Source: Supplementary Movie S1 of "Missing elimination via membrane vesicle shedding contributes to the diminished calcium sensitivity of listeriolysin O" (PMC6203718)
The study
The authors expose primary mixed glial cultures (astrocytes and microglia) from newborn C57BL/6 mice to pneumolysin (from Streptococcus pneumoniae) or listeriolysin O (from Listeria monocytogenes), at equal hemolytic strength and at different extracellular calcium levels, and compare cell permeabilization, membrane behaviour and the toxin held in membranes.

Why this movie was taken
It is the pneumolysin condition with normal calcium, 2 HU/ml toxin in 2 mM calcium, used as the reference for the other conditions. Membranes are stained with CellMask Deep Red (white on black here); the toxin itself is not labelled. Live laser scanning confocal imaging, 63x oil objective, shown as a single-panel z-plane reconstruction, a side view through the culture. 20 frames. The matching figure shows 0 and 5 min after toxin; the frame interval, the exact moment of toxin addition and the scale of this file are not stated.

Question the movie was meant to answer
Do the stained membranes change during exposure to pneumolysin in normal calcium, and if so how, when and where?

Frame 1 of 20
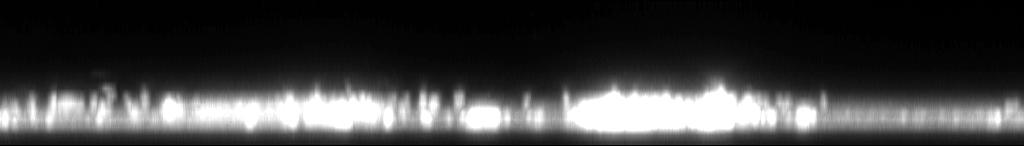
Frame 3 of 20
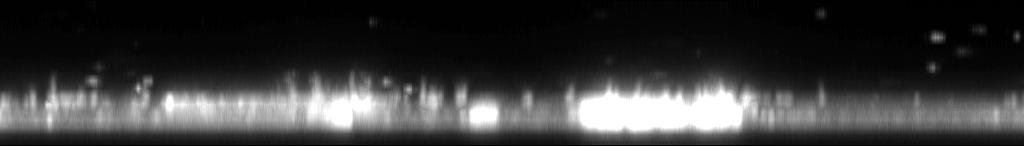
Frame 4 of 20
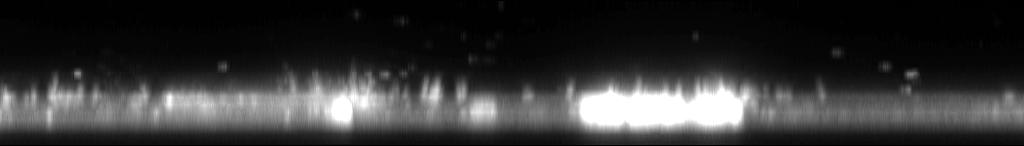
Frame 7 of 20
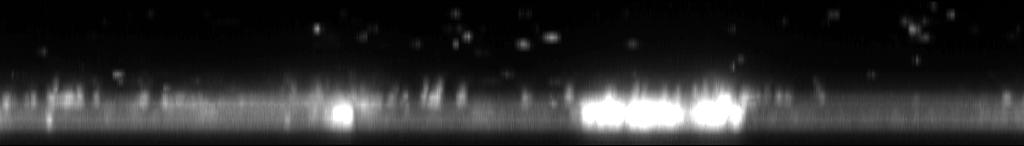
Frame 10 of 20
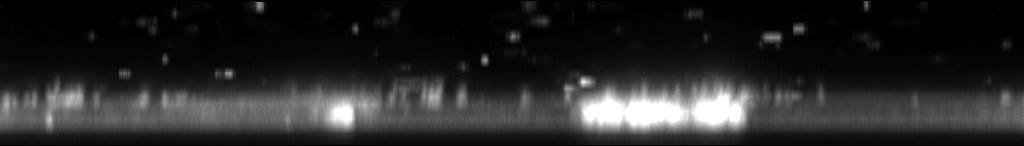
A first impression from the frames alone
Surface projections rise and then fade, peaking about when free particles first appear. Seen: a low surface bump at frame 1 becomes taller at frame 2 and splits into several thin strands at frames 3-4, while the membrane below loses stain. The tallest strands weaken by frames 5-6 and are faint by frame 8, while a shorter stump stays at the same site. Particles first become obvious at frame 3 and more abundant by frame 6. Established: pore-forming toxins can cause membrane tubulation and vesicle shedding through calcium-dependent repair. Inference: the strands could be short-lived tubes or chains of vesicles that feed the particle pool, which would give shedding a visible intermediate. They could also be actin protrusions, or pre-existing processes revealed as glare falls. A small rise of the whole sheet at frame 4 adds to the height, but lengthening starts earlier.

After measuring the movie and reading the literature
Three small surface spikes rise, then fade
In one movie of glial cells given a pore-forming toxin, 3 of 14 bright spots on the upper surface rose just as free membrane particles first appeared and then faded, but nothing shows that the spots turn into the particles.

What is missing comes first. There is no toxin-free movie, no volume data, no actin or annexin marker and no visible detachment, so neither the cause of the spikes nor their role in shedding can be tested here.

What is seen: of 14 surface peaks found automatically in frames 3-4, three rise and then fade over several frames, all over the smaller bright body. With the substrate aligned they gain 25-27 grey levels over their flanks between frames 1 and 3 and drop to 4-6 by frame 8. Frame 3 has no substrate offset, the pixels are unsaturated and the background does not fall, so falling glare alone cannot explain the rise. Relative to the dimming sheet, the spikes still fade.

The limits are strong. Height changes by only 2-7 px, less than one apparent z-step, and at one of the three sites contour height hardly falls at all. Frames 4-5 are shifted 2-3 px. The whole layer above the sheet brightens at frames 3-4. Five of 14 sites persist, including those between the two bright bodies that the first reader listed as weaker examples; four look like passing particles, one is weak and one declines from frame 1.

Particles go from 0 to 10 to 16 at frames 1, 3 and 4, so the spikes match the first wave, yet release continues after they fade. Near-surface particles lie near projection sites early (p=0.016-0.03), but not for the fading group alone (p=0.07-0.10) and not in frames 9-20 (p=0.44). Sites were chosen after the fact, so this is a hint at most.

The transient repeats in 0 of 3 other movies. In the calcium-free pneumolysin movie, where the paper reports that shedding is blocked, strands lengthen, look beaded and persist. I could not confirm the absence of free particles there, because my mask also counts attached strands. Taken with the paper's count, strand growth would not be enough for release; swelling or actin could explain it as well. The listeriolysin movies are mixed: S3 is partly out of frame and S4's flat part shows no growth.

The source paper counts free vesicles only; Fig 3B shows strands without comment. Thin outward protrusions during microvesicle release are already described for the related streptolysin O (PMC3931818). What remains is a small new case of a known kind: a local rise and fade at three sites, and an unexplained growth of strands without calcium. Fast 3D imaging with annexin and actin markers, a toxin-free control, and calcium added back would decide it.

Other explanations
1. Pre-existing processes (microvilli, filopodia) lifted or swung through a thin vertical section, or raised by swelling (about 35%). For: bumps already at frame 1; broad brightening above the sheet at frames 3-4; change of less than a z-slice; 5 of 14 sites persist. Against: lateral drift 1 px or less in frames 1-10 (about 5 px by the end). Sideways (y) motion untested.
2. Focus, saturation, glare or stain loss (about 12%). For: 2-3 px shift in frames 4-5; 7% saturated pixels at frame 1; median sheet brightness falls 172 to 112 between frames 3 and 8. Against: no offset at frame 3; rows unsaturated; excess at the three sites falls about 3- to 7-fold, depending on the rows used, more than the sheet.
3. New actin-driven filopodia (about 8%): possible, no actin marker, cannot be separated from the best explanation.

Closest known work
PMC3931818 (opened) is nearest: streptolysin O on HEK 293 and SH-SY5Y cells; pores are quarantined in compact spots or 'thin outward protrusions' and shed; Video S4 is captioned as protrusion formation followed by microvesicle release; the Discussion likens them to tunneling nanotubes. Same: related toxin, protrusions during shedding. Differs: annexin A1 marker and cell lines. Left as new here: only the setting (pneumolysin, primary glia, membrane dye), a local time course at 3 sites, and the strands in calcium-free S2.
PMC3659287 (opened): pneumolysin binds actin; no match for filopodia, protrusions or tubules.
PMC12847973 (opened): microvesicle shedding for candidalysin, SLO and aerolysin; passages returned show no protrusion time course.
PMC9865450 (abstract only): vesicles from cells exposed to related toxins. PMC11257967 (abstract only): protrusions as vesicle sources.

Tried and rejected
Aligning on surface stumps by cross-correlation was unstable, so bottom-edge position was used. A whole-width persistent-texture measure did not isolate the S1 transient (topmost row 74-82 throughout, highest at frames 3-4) and mixed in drift elsewhere. Particle counts in S2-S4 were not used as free-vesicle counts. S3 heights on the left and S4 dome values are unreliable. Glare unmasking was rejected as the sole cause; focus drift rejected for frame 3 but adds to frames 4-5.

